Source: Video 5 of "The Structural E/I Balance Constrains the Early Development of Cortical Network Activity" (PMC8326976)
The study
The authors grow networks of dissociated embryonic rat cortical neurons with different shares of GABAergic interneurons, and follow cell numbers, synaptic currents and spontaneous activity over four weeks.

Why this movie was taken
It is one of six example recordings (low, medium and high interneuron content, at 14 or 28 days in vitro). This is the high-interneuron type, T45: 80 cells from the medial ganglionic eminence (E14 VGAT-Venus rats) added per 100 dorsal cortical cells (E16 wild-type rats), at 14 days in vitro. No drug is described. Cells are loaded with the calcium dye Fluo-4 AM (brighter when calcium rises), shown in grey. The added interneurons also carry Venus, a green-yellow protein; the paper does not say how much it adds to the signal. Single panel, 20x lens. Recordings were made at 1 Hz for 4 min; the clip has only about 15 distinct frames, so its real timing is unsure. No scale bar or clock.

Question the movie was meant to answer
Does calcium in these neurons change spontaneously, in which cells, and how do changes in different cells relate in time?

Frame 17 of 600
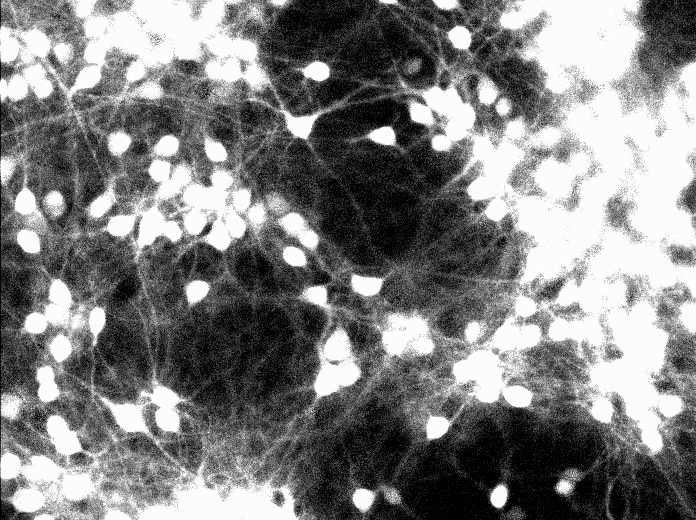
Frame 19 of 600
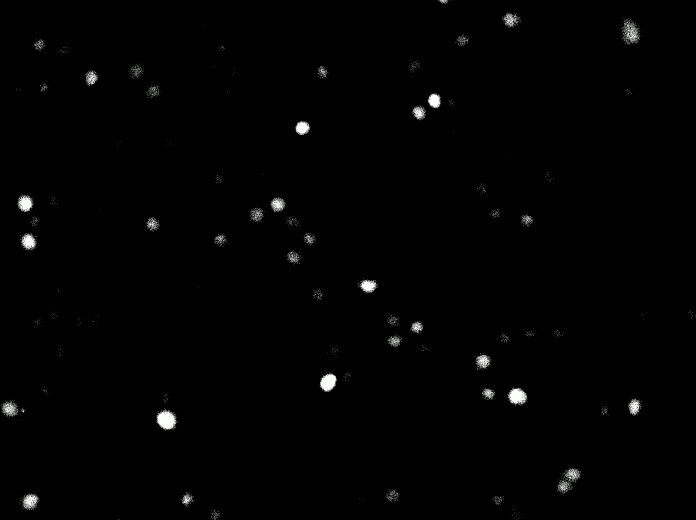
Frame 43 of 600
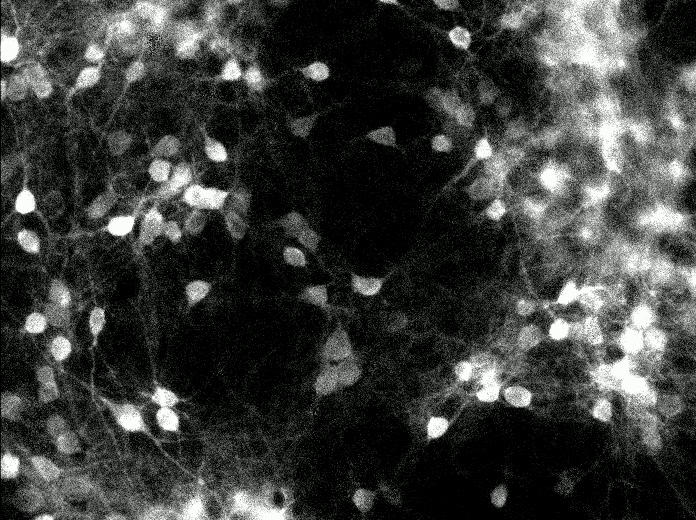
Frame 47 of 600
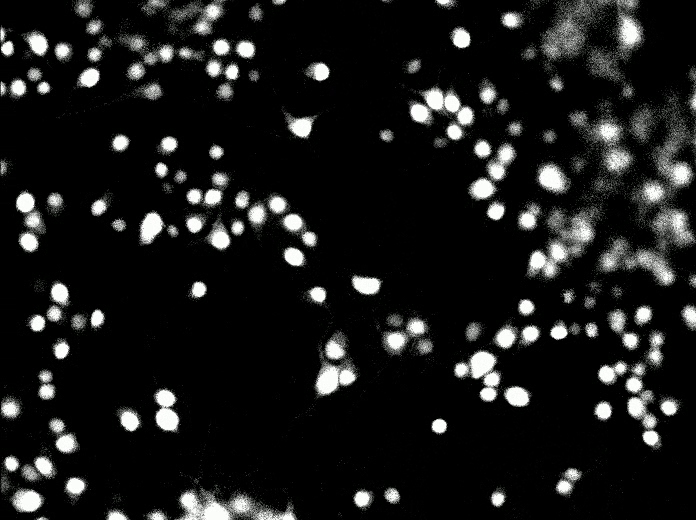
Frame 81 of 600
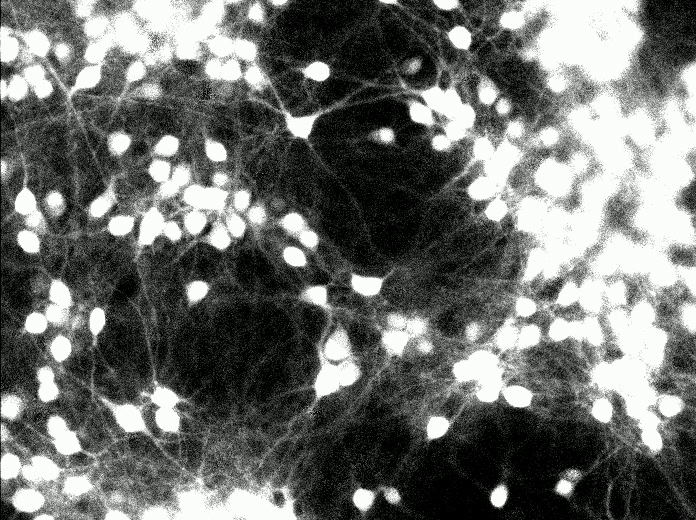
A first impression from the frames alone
Calcium rises or persists late in compact cell-body cores after the neurites have dropped out. Seen: neurites, mesh and whole somata brighten together, and in the next distinct image only round cores smaller than the somata remain (a few dozen after the first burst, well over a hundred after the second). Inference: if the display shows change between images, calcium is still rising in the cell centre while dendrites have stopped rising. A delayed perinuclear or nuclear phase after each network burst could feed activity-dependent transcription. Alternatives are the small surface-to-volume ratio of the soma centre, out-of-focus thickness, or a threshold that trims thin soma edges. Established work in hippocampal neurons found no measurable delay at the nuclear envelope, so a nuclear reading is uncertain.

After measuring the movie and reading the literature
Cell centres keep rising after neurites stop
In five of nine network bursts, calcium in a compact core of many neurons is still climbing one second after it has stopped climbing measurably in the neurites and outer cell body; the core is probably the nucleus, though no nuclear stain exists, and fast imaging has already described such a delay in hippocampal neurons.

What could not be tested comes first: there is no nuclear stain, no raw trace of core and rim, and only one frame per second. So the core's identity and the size of the lag are inferred.

When these cortical networks burst, calcium rises in neurites and cell bodies together. In 5 of 9 bursts, one second later, the neurites are dark and round cores remain: 46 and 185 in the two bursts named, 113, 189 and 162 in three others; in 4 of 9 bursts there are none. Each image is F(t+1)-F(t), held for two or three movie frames. A bright core is calcium still rising; black is flat, falling, or rising below a display floor. "Rises late" fits; "persists" does not.

Bursts 2, 6 and 8 have first images dim enough to compare the same pixels. There the first rise is nearly flat across the soma, core/rim 1.10-1.23; in the second image it is 3.4-3.8, larger in 54 of 54 measurements. These come from cells with a separable core, so they do not give the share of all neurons. Fixed thickness or dye cannot switch between images. Cores return to the same off-centre place (r at least 0.91), and overlap another burst's cores (0.92) better than the soma centre (0.74). The first burst is saturated and cannot carry this test. Movies 1-4 repeat the pattern, strongly in 3 and 4; Movie 6 was not testable.

Some measurements went against a simple lag. Cells with a dim first image should show more rim rise in the second; they did in bursts 6 and 8 but not burst 2 (rho -0.19), and core area followed only in burst 6. One cell silent in burst 2's first image was still core-dominated in the second. Uncaging work saw no nuclear-envelope delay (PMC1950097).

A late-filling compartment, most likely the nucleus (75%), remains the best reading; graded diffusion and slower clearance without a barrier is the main rival (15%).

The paper analyses one region per cell. Its Figure 7 and its graph of this movie, Image_5, show some cells rising in a second frame but not where in the cell; graphs of the other movies were not opened. The delay is known: PMC9795003 found the order dendrite, sub-membrane, centre, nucleus, with peak flux at 0.2 s in soma and 0.6 s in nucleus. What is left is a spontaneous-burst, many-cell example. Links to transcription are untested.

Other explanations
1. Threshold trimming thin soma edges: about 5% as sole cause in bursts 2, 6, 8. For: a display floor exists and sharpens edges; in 38/54 measurements the core was already somewhat brighter, and in the saturated first burst it cannot be tested. Against: a scaled, thresholded copy of image 1 would keep the rim lit at the brightness the core reaches; ratio jumps survive a 50-level floor. Movie 2 frame 398 shows an irregular whole cell in a second image.
2. Out-of-focus thickness or dye amount at the centre: about 2% alone. Same in both images; mean image 1 profile is flat across the soma.
3. Graded diffusion and slower clearance in the soma centre, with no nuclear barrier: about 15%. For: PMC9795003 reports a graded dendrite-to-nucleus order; the geometric centre already overlaps the cores 0.74. Against: off-centre cores with repeatable places fit better between bursts (0.92).
4. Movement, focus change, repeated frames: under 2%. Core positions agree within about 1 px; repeats are frame holding.
5. Late spikes or store release in the soma: cannot be excluded as a contributor; the silent-first cell in burst 2 would fit a late, core-weighted rise.

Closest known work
PMC9795003 (passages opened) is nearest: cultured hippocampal pyramidal neurons, Fura-2, widefield up to 30 Hz. Evoked calcium rises first in dendrites, then sub-membrane, central soma and last the nucleus; flux peaks at 0.2 s in sub-membrane/central soma and 0.6 s in nucleus. Same: order and derivative-type readout. Differs: evoked trains and KCl, hippocampus, identified nuclear region. Left as new: only the setting (spontaneous bursts, cortical/MGE cultures, many cells per field), with poorer time resolution and no nuclear identification.
PMC1950097 (passages opened): Fluo-4 with local uncaging in hippocampal neurons; no measurable delay at the envelope at 11.6 Hz, with half-times of seconds. Contrary to a nuclear-barrier reading.
PMC3403568 (opened): abstract on nuclear shape and calcium; no burst lag.
PMC6666017 and PMC3127091: not available. PMC2718706: search result only.

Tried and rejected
Lag visible after every burst: rejected, 4 of 9 bursts show no second image. Threshold-only account: rejected for bursts 2, 6, 8; untestable for bursts 1 and 4, whose first images are saturated. Circular core choice: cores from other bursts still show the effect (12/12, 4/4, 28/28) though smaller in burst 6 (1.97). Geometric centre as the core: fits less well, 0.74 versus 0.92. High-interneuron specificity: rejected, seen in T05 and T25 movies. Dim-first-image prediction: held for rim rise in bursts 6 and 8, failed in burst 2; held for core area only in burst 6. Lag in milliseconds: not estimated, since burst onset within the frame is unknown and second-image cores saturate.

